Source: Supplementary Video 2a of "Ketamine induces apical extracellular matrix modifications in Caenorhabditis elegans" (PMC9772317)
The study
The author grows Caenorhabditis elegans on ketamine and tests what the drug does to development, the vulva, neuron migration and the cuticle, the collagen-rich extracellular matrix covering the body. Synchronised L1 larvae are placed on bacteria-seeded NGM agar plates containing 2.5 mM ketamine, or M9 buffer as vehicle control, and grown at 25 °C. Several mutants with altered cuticle and body movement are compared with and without the drug.

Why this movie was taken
It records movement of rol-9(sc148) mutant worms, most likely the vehicle-treated control of a vehicle/ketamine pair. The file has no label; strain and treatment are inferred from file order, so they are not certain. It is a single panel showing several whole worms (dark) on a plate in transmitted light, with no fluorescent marker. Worm age, frame interval, total time and scale are not given; no clock or scale bar is visible in the frames supplied.

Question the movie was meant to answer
How do these mutant worms move and hold their bodies on the plate in this condition?

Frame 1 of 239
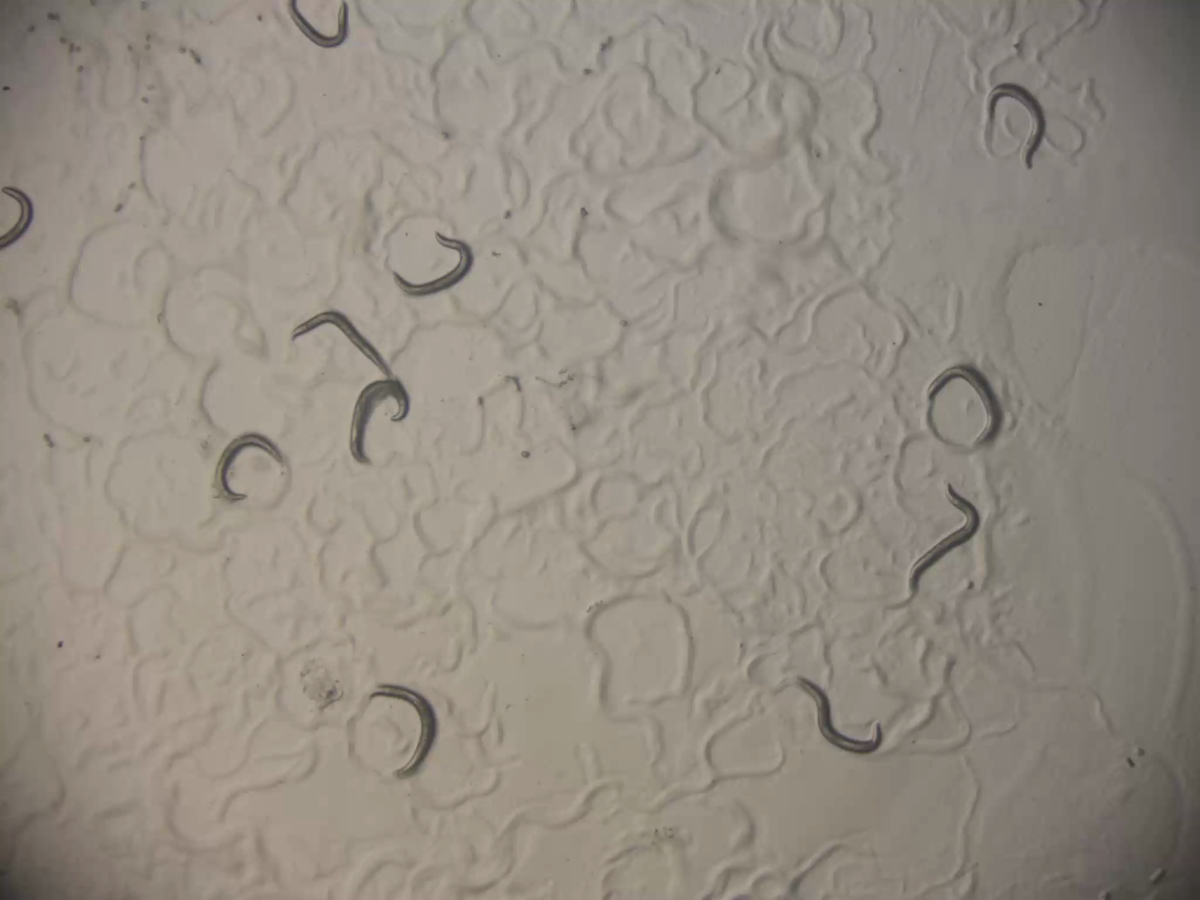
These are *C. elegans* crawling over a bacterial lawn, their bodies built as pressurised tubes enclosed by a collagen-rich cuticle. In a wild-type worm lying on its side, motor neurons drive the dorsal and ventral body-wall muscles in alternation. The muscles pull on the cuticle through epidermal attachments, and the elastic cuticle helps restore shape, so bends travel along the body and push the animal along a sinusoidal path. In roller mutants, from other work, a helically twisted cuticle and body make the animal rotate about its long axis as it crawls, turning that path into circles. The movie asks how strongly this defect shapes movement and posture here, probably without ketamine.

About ten worms are in view, and most hold one deep, same-sided bend, a C or hook, rather than a regular wave. Several lie along closed rings pressed into the lawn, including one curled almost full circle, and many loops of about a body length across cover the plate. These tracks are the animals' recent history and fit repeated circling, as expected of rollers. The defect is not uniform: one worm holds a shallow S and others are straighter with one sharp bend. Rotation and active propulsion cannot be judged from one still.

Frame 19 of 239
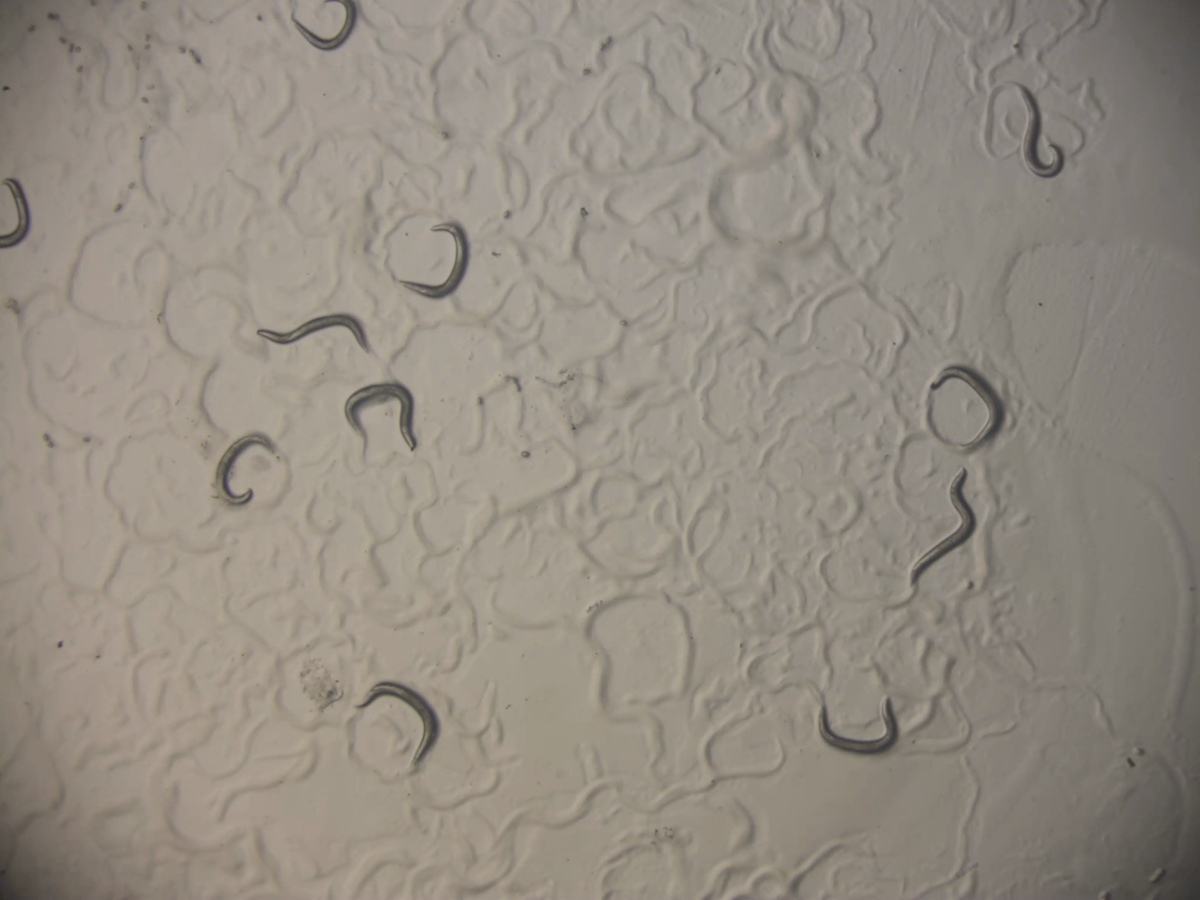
These worms are propelling themselves actively, which the first still could not show. In the worm just above the hooked animal, the body slides through a bend that stays almost fixed in the lawn, so the bend shifts rearward along the body as the leading end extends and the thin rear end, probably the tail, follows. This is how muscle waves normally generate thrust against the groove. The hooked worm likewise feeds its body around its arch, vacating a groove behind it.

Steering differs between animals. The worm on the lower right goes from a shallow S to a U as its leading end keeps curling to one side, whereas the upper right worm goes from a C to an S by bending its leading end the other way. Opposite-side bending is therefore still possible, and motor drive is clearly present. A twisted cuticle could bias how those bends steer the body, but rotation about the long axis is not resolved here. Several ring-bound worms make only small shifts, so engagement in crawling is uneven.

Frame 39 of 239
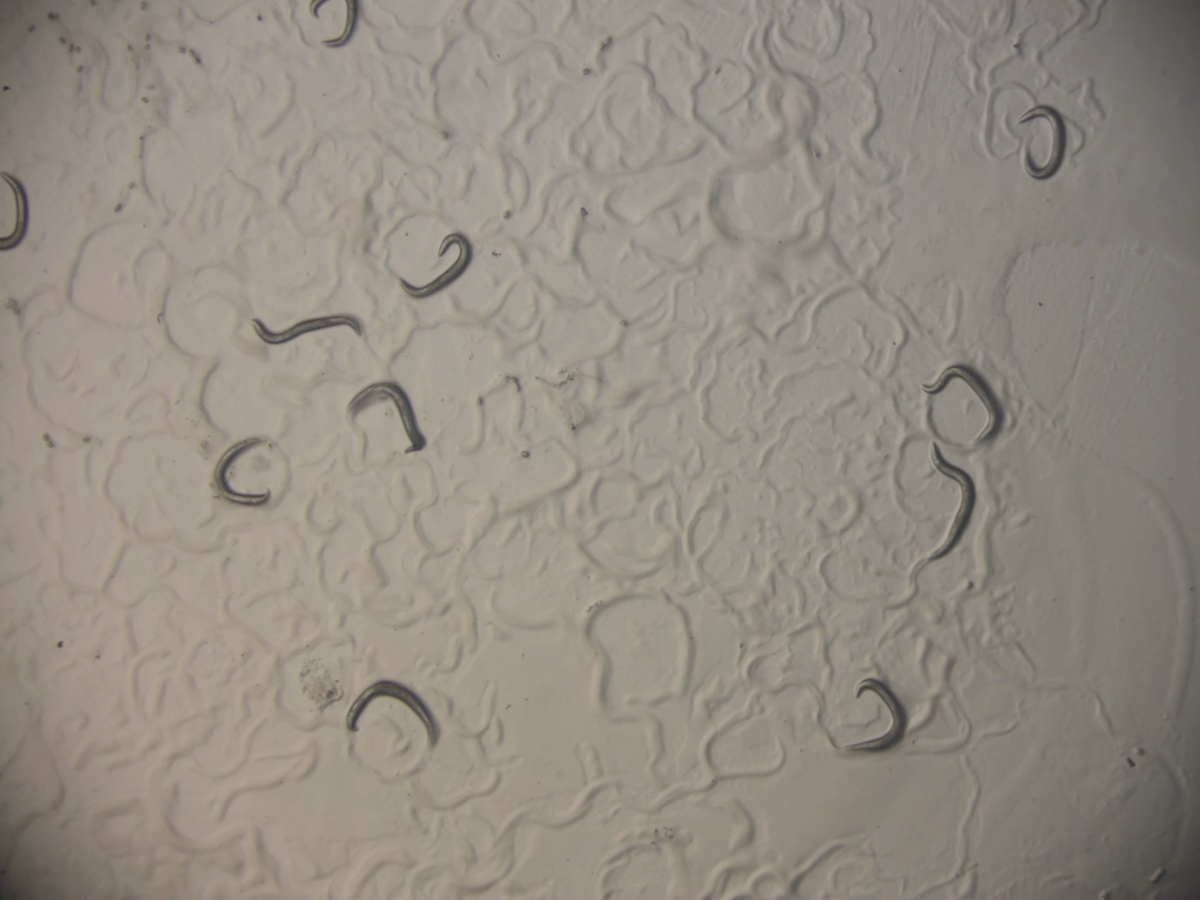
These worms combine one-sided circling with working control of steering and direction. The lower-left worm first swings its leading end inward, then feeds its body along its ring. The lower-right worm keeps turning the same way, from a U to a tighter hook. The upper-right worm enlarges the new counterclockwise bend at its front into a near-closed loop and slides through it, while its older clockwise bend runs off the rear. Its S was therefore a changeover from one turning direction to the other, with the new bend passing back along the body. A twisted cuticle probably biases these paths, but axial rotation still cannot be seen.

Other animals show that the bias is not absolute. The worm above the hooked animal advances, then backs up along its groove from about the middle of the interval, and the ring-bound worm above it slides a short way clockwise, tail first, before moving forward again. In other work, such reversals reflect a switch from forward to backward command interneurons and motor neurons. The hooked worm swings its leading tip both ways while advancing little, and the right-hand ring worm bends its tip outward. Anterior muscles can therefore probably still bend both ways if, as seems likely, these tips are heads.

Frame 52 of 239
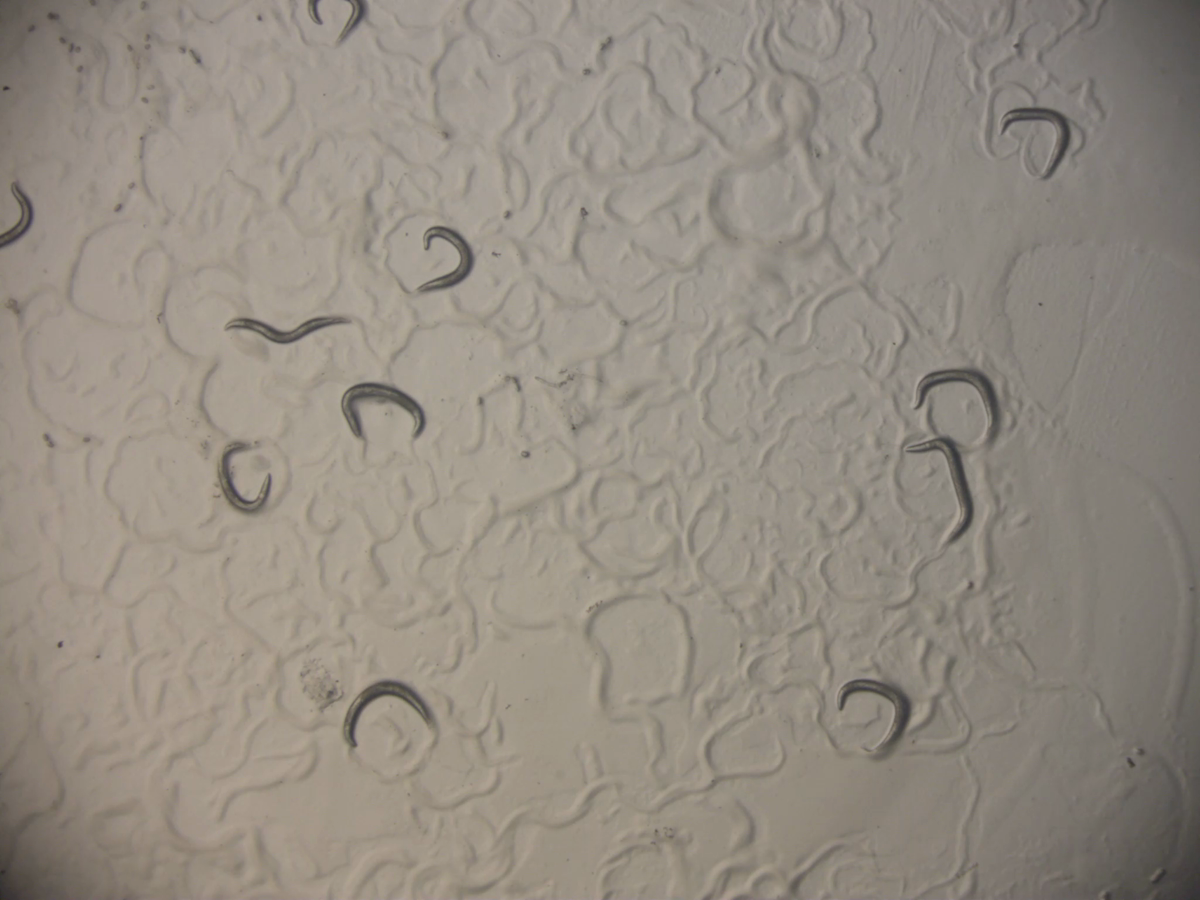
The worms turn with a shared handedness, the strongest sign so far that one chiral cause steers them. The lower-right worm, the small-ring worm beside the hooked animal and the lower-left ring worm all slide their bodies counterclockwise, as viewed here. The pair at the right edge steer the same way as their front ends bend inward; for the upper one this replaces the earlier outward bend. Independent steering choices should give both directions, so a body-wide helical twist in the cuticle is a likely cause. In other work rol-9(sc148) is a right-hand roller, caused by a gain-of-function change in MLT-11, a predicted protease inhibitor needed for moulting rather than a collagen (PMC8733821), so one turning sense is expected if the strain is as inferred. Rotation about the long axis remains unresolved.

The hooked worm changes direction. After its lower tip straightens, its body slides back over the arch by about a fifth of its length and its other end re-enters the vacated groove. Its command circuits can therefore probably still switch between forward and backward drive. The shallow-waved worm above it slides past a nearly fixed bend, so traveling waves persist without tight circling.

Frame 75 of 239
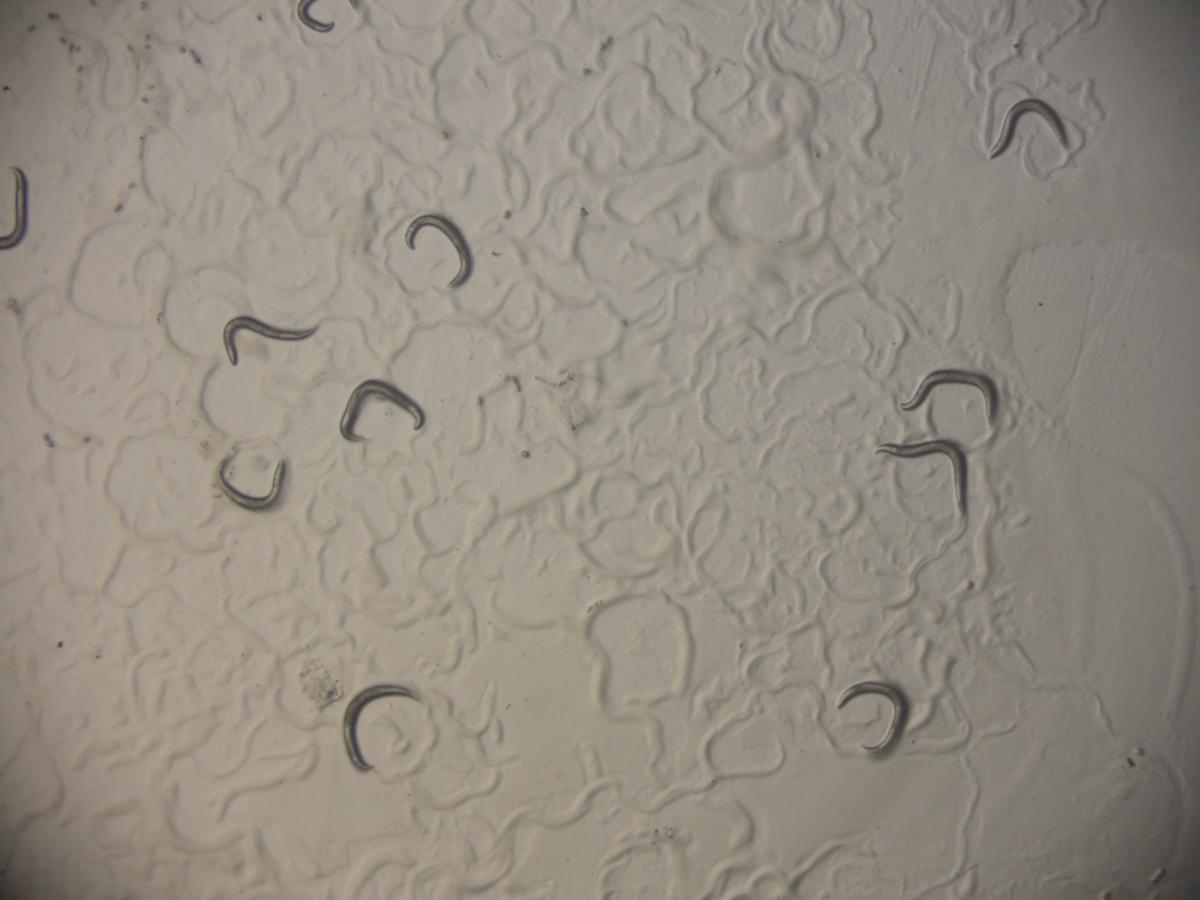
Most worms now feed themselves along same-handed arcs, which extends the shared handedness. The small-ring worm, the lower-left worm, the worm on its own ring above the hooked animal and the upper-right worm all slide counterclockwise as viewed, their rear ends following the curve. The lower animal of the right-edge pair advances around its bend in that direction too. The shallow-waved worm curls its leading end over the same way and its body begins to follow, although one such bend could equally be a single phase of ordinary undulation.

The circling worms have not stopped making waves. In the lower-left and small-ring worms, one counterclockwise bend after another forms near the front and passes rearward as the body slides through it, with no clockwise bend of note between them. A wild-type wave would alternate sides. If a twisted body rolls, dorsal and ventral muscles can take turns forming the bend on the same side of the path, which would give this pattern. That is probably happening here, but strongly one-sided bending could look the same and no body landmark shows the rotation.

Progress remains uneven. The hooked worm straightens and then recurls its right-hand tip with almost no net travel, and the lower-right worm briefly opens its curve before restoring it. The upper right-edge worm flicks its leading tip outward again, so local bending still varies around the chiral bias.

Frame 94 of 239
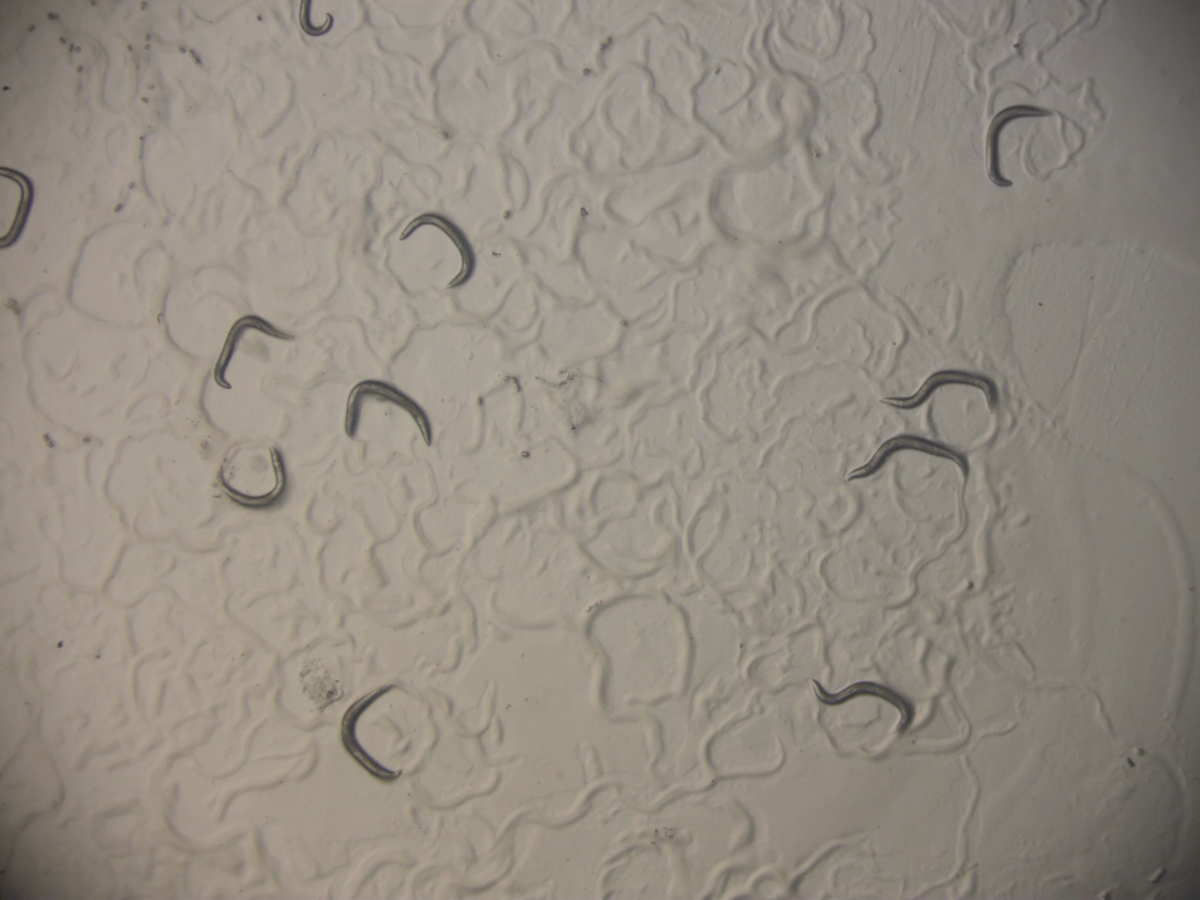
The worms keep their shared turning sense, yet some now bend against it while moving, so the chiral bias steers them without locking the body into a C. The upper-right, lower-left and formerly shallow-waved worms slide further counterclockwise, their rear ends following, and the lower right-edge worm draws its straight rear section around its bend. The small-ring worm also keeps travelling, turning about 25 degrees around its ring while its leading tip swings inward and out again.

The lower-right worm is the clearest exception. Its rear still follows the ring, but its front straightens out of it and bends outward, turning a C into an S. The upper right-edge worm's outward tip bend, which I had called a flick, is likewise sustained as its body advances. Both body sides can therefore still shorten in turn, although a roll could contribute. Such exits probably help explain the overlapping loops on the lawn.

The ring-bound worm above the hooked animal opens its curled front with almost no net travel, probably an exploratory head swing. The hooked worm extends its right-hand tip and creeps clockwise, against the majority, so the shared handedness is not universal.

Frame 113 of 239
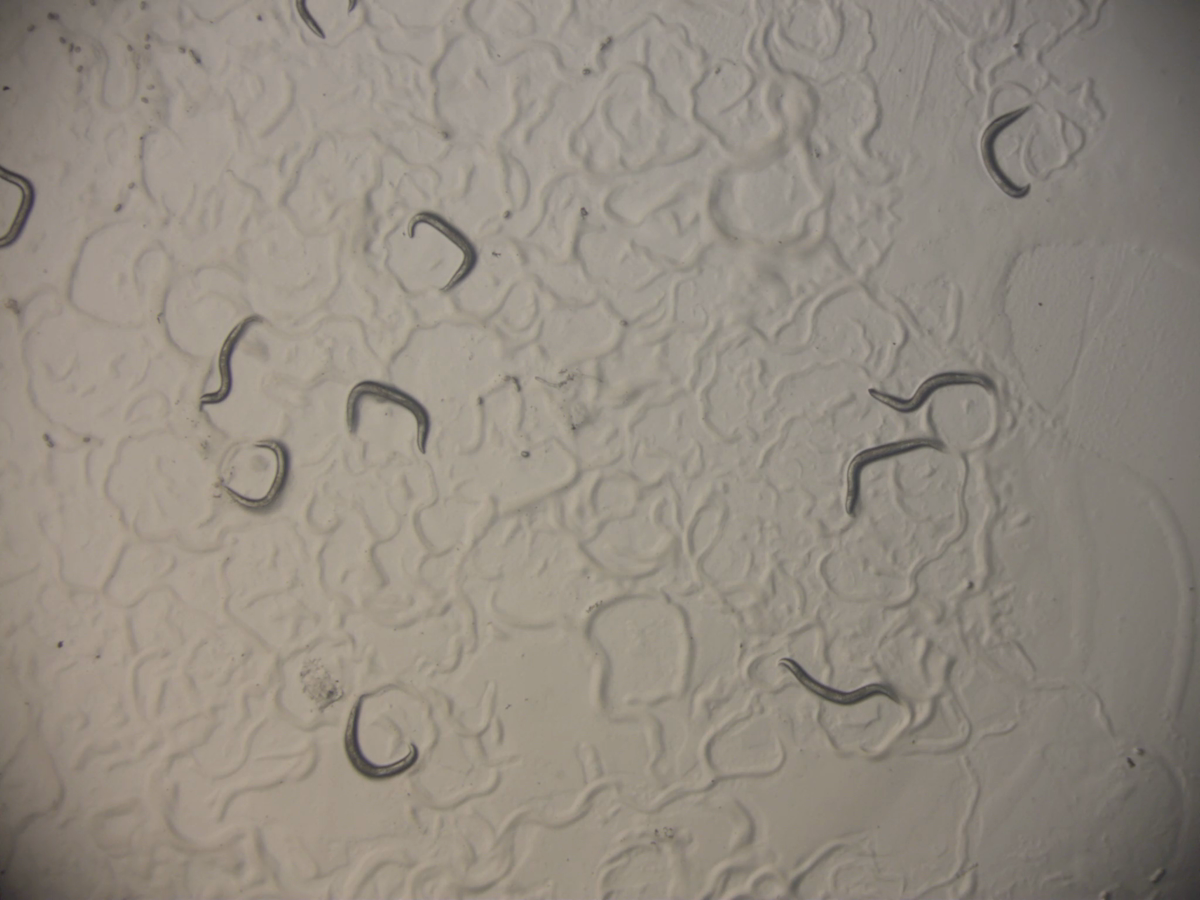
The lower-right worm has largely left its circle, because the counter-bend it started at the front has now passed to mid-body. The front reaches outward while the trough stays almost fixed in the lawn and the rear follows, so a normal propulsive wave can still travel along this body. In other work, B-type motor neurons couple bending from anterior to posterior through proprioception (reviewed in PMC8560089), and something similar probably operates here. The worm above the small-ring animal may be starting the same exit: its leading end straightens, then hooks outward, as its rear is drawn around the arch.

The upper-right, lower-left and lower right-edge worms keep sliding counterclockwise, and the small-ring worm does so as strongly, turning about 40 degrees around its ring. The chiral bias therefore persists alongside these exits, although axial rotation is still not visible. The hooked worm and the ring-bound worm above it mainly flex their tips, the latter slipping slightly back along its ring before its front curls inward, with little net travel; local bending without body-length propulsion remains common.

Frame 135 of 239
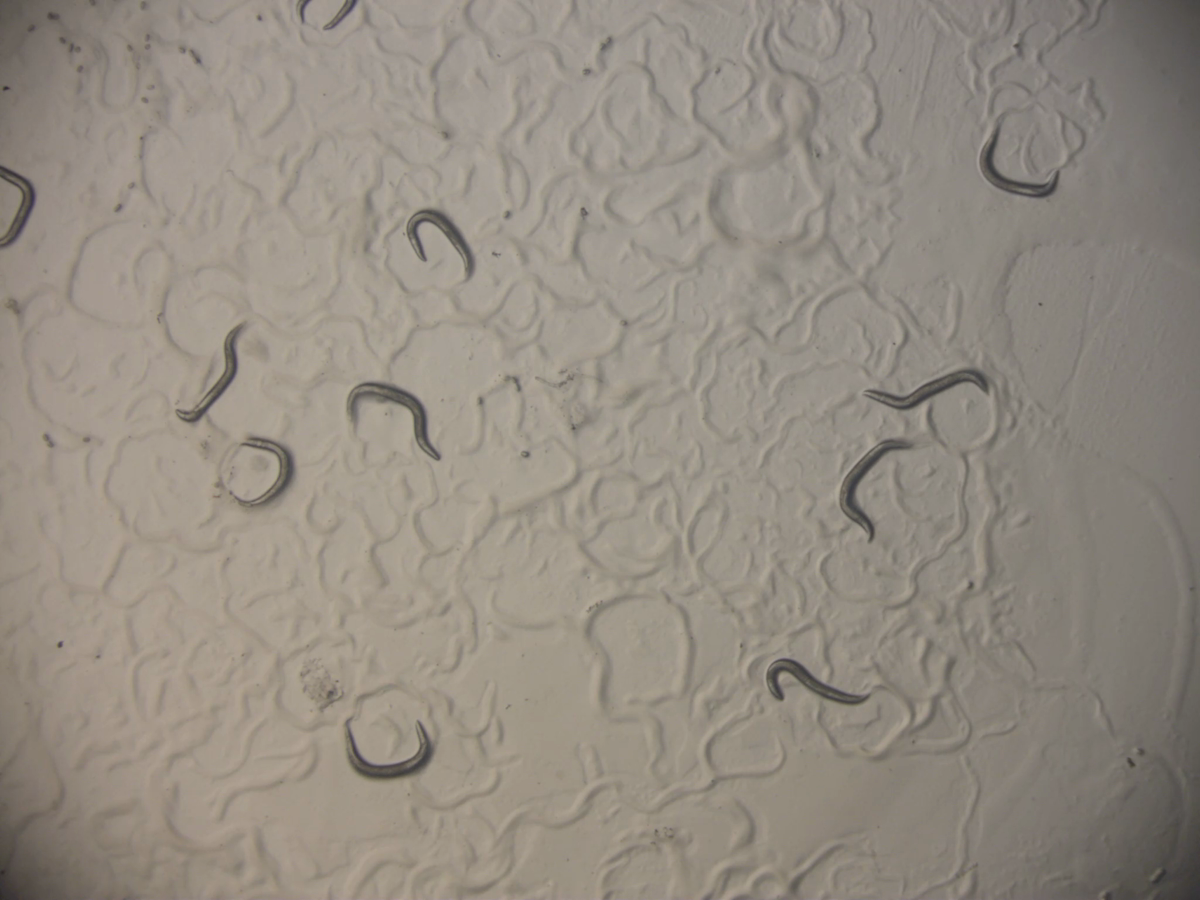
The worms pair brief departures from circling with a return to the shared turn, which suggests a chiral bias that keeps reasserting itself. The lower-right worm shows this best: with the clockwise counter-bend still in its mid-body, its leading end curls back counterclockwise into a hook while the rear is drawn forward. A head that steers freely can do this too, but the repeated return to one handedness fits a twisted cuticle pulling on an otherwise working wave generator.

The lower-left, upper-right, small-ring and lower right-edge worms advance further counterclockwise. The ring-bound worm above the hooked animal, which had been flexing its tip, now joins them: its inward curl deepens and its rear follows around the arch. Tip curling therefore probably sets the direction that later propulsion uses.

The worm above the small ring continues its exit, extending as a straighter body with its tip hooked outward. The hooked worm bends its right-hand tip outward with little net travel, and the left-edge worm barely moves. Axial rotation remains unresolved.

